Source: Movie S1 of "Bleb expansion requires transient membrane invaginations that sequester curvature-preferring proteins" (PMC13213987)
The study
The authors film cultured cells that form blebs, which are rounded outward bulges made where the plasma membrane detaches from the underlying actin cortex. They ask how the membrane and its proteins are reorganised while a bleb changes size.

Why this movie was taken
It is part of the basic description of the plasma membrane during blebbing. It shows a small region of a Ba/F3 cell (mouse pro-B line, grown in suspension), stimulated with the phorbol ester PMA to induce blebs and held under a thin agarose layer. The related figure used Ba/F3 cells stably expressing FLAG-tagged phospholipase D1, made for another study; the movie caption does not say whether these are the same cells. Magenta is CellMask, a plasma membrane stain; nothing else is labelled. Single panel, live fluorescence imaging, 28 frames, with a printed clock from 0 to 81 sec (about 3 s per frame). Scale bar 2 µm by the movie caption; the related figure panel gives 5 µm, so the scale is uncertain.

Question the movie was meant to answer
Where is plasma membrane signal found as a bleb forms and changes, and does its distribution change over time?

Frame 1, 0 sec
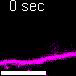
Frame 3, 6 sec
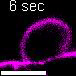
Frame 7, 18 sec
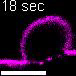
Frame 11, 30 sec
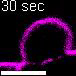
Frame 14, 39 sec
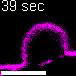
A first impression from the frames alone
Continuous base membrane thins and breaks into separate beads. Seen: a band across the base at 3 s thins by 6 to 9 s and is a row of separate spots by 12 s, while the bleb above remains nearly unchanged. The spots then hold position. Established: membrane tubes and strips can bead or divide under tension or through curvature-sensing proteins. Inference: the cell may leave a sheet or tubule network pinned at discrete cortical anchors, with the membrane between anchors pulled into the bleb. Bead positions would then map the surviving membrane-cortex attachments. Gradual thinning before beading favours drainage between anchors over vesicles arriving from the cytoplasm.

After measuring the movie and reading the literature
Bleb opening leaves membrane beads at its base
In two blebs filmed with a membrane stain, the continuous line of membrane along the old cell edge disappeared progressively as the base opened, leaving a few fixed spots, but whether these are remnants or newly grown tubes cannot be told from single image planes.

When a bleb inflates, its membrane must leave the actin cortex. This movie shows what remains at the old boundary, in one bleb; one more, in Movie S4, can be compared. The decisive tests, a CellMask z-stack and a marker of cortical attachment, are not available, so what follows is an order of events and not a mechanism.

The observation is real. At 0 s the edge is continuous; at 3 s a nearly full-sized bleb stands over a base still closed in this plane; by 12 s the base is a row of spots. Mean base signal falls 187 to 79 by 12 s, and the base is far more uneven than the bleb wall in the same frames (min/max 0.06-0.17 against 0.59-0.80). The flanking edge does not dim.

The band does not thin uniformly and then bead. Loss starts near the middle and moves outwards while the in-plane opening widens from 11 to 39 px under an almost still wall. Of three spots, one holds 97-130 to 27 s, one fades slowly, one is lost. This resembles a passing detachment front; widening of bleb necks by detachment is established.

The HT1080 bleb in S4 repeats the progressive loss: 2 of 2. Sites that later carry FBP17 keep CellMask (about 180 to 150) while gaps fall to background (about 200 to 80), and late patterns correlate at 0.92, early ones at -0.43. FBP17 on average reaches most of its level after the gaps open.

Several measurements count against simple remnants. Mean S4 bead signal dips to 140 and recovers to 157-161; at one place it falls almost to background before returning. At one site FBP17 rises before neighbouring membrane is lost. In S1 a gap refills after 18 s. Some growth or movement therefore occurs.

The main rival is nearly as likely: a closed base beside a large bleb suggests an out-of-plane connection, so the neck's rim could leave focus while tubes grow anew.

The paper shows these spots for this bleb, shows by EM that they are surface-connected tubes, and proposes that surviving attachments nucleate them; it calls them de novo and counts them by FBP17. Pinning is thus already in its Discussion. What is left is the continuous phase, its ordered loss and partial retention, in two blebs. Anchoring and drainage into the bleb remain inference; beading of a single strip is disfavoured.

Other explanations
1. Optical plus new growth: the band is the neck rim leaving the focal plane, and the spots are tubes forming anew meanwhile (the authors' de novo account). About 0.4. For: opening widens, loss is ordered, closed base at 3 s; part of the S4 bead signal dips almost to background and returns; future bead sites are not brighter beforehand. Against: fading haze over fixed beads should dim them, yet S1 x48-50 holds 97-130 while gaps lose about 110. Balanced growth and fading would fit; only a z-stack decides.
2. One strip or tubule beading by pearling or scission, the reader's title. About 0.07. Against: ordered loss and uneven spacing; little gain at spots (S1 x49 rises briefly at 12 s). FBP17 preceding loss at one S4 site leaves a role for it open.
3. Vesicles arriving or pre-existing below the edge. About 0.02. Against: spots lie on the former edge, EM tubes join the surface, surface dyes label them, FBP17 structures match no organelle marker (text). Invaginations hidden by the bright edge are not excluded.
4. Noise, bleaching or display artefact. About 0.01.

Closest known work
PMC13213987 (source, opened) is nearest: same beads, tubes, FBP17 and residual cortex, and attachment as nucleation point. Left as new: the continuous phase, its ordered loss, and partial membrane retention at later FBP17 sites, in two blebs.
PMC5709380 (passages read): progressive membrane-cortex detachment model; cites measured growth of neck radius (Charras 2008) and peeling theory (Alert and Casademunt 2016). Same: opening widens by detachment. Differs: nothing left behind in the passages read. Charras 2008 was not available.
PMC10787898 (passages read): surface-connected tubes during de-adhesion of ATP-depleted HeLa; different surface, minutes, tension drop.
PMC13083957 (same lab, term search only): no such result returned.
PMC11900186, PMC11473597 (openings only): bulging of retraction fibres, outside the cell.
Searches 27-29 and 31-34 gave no paper measuring membrane left behind by a bleb's detachment front.

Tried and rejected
Noise: wall comparison. Bleaching or drift: level flanking edge, stable spots to 27 s. Pre-patterned bright sites: early CellMask in S4 does not predict later FBP17 (r -0.43). GFP bleed-through making S4 beads: unlikely, since mean bead CellMask stays 154-151 from 10 to 12 s as FBP17 goes 36 to 98. My first claim that beads never rise: withdrawn, S4 beads partly recover and an S1 gap refills. Bead width as a scale test: about 3-3.6 px for most fits favours 5 um, but resampling is unknown, so only a hint. S7 Cav1 profiles too noisy to time.

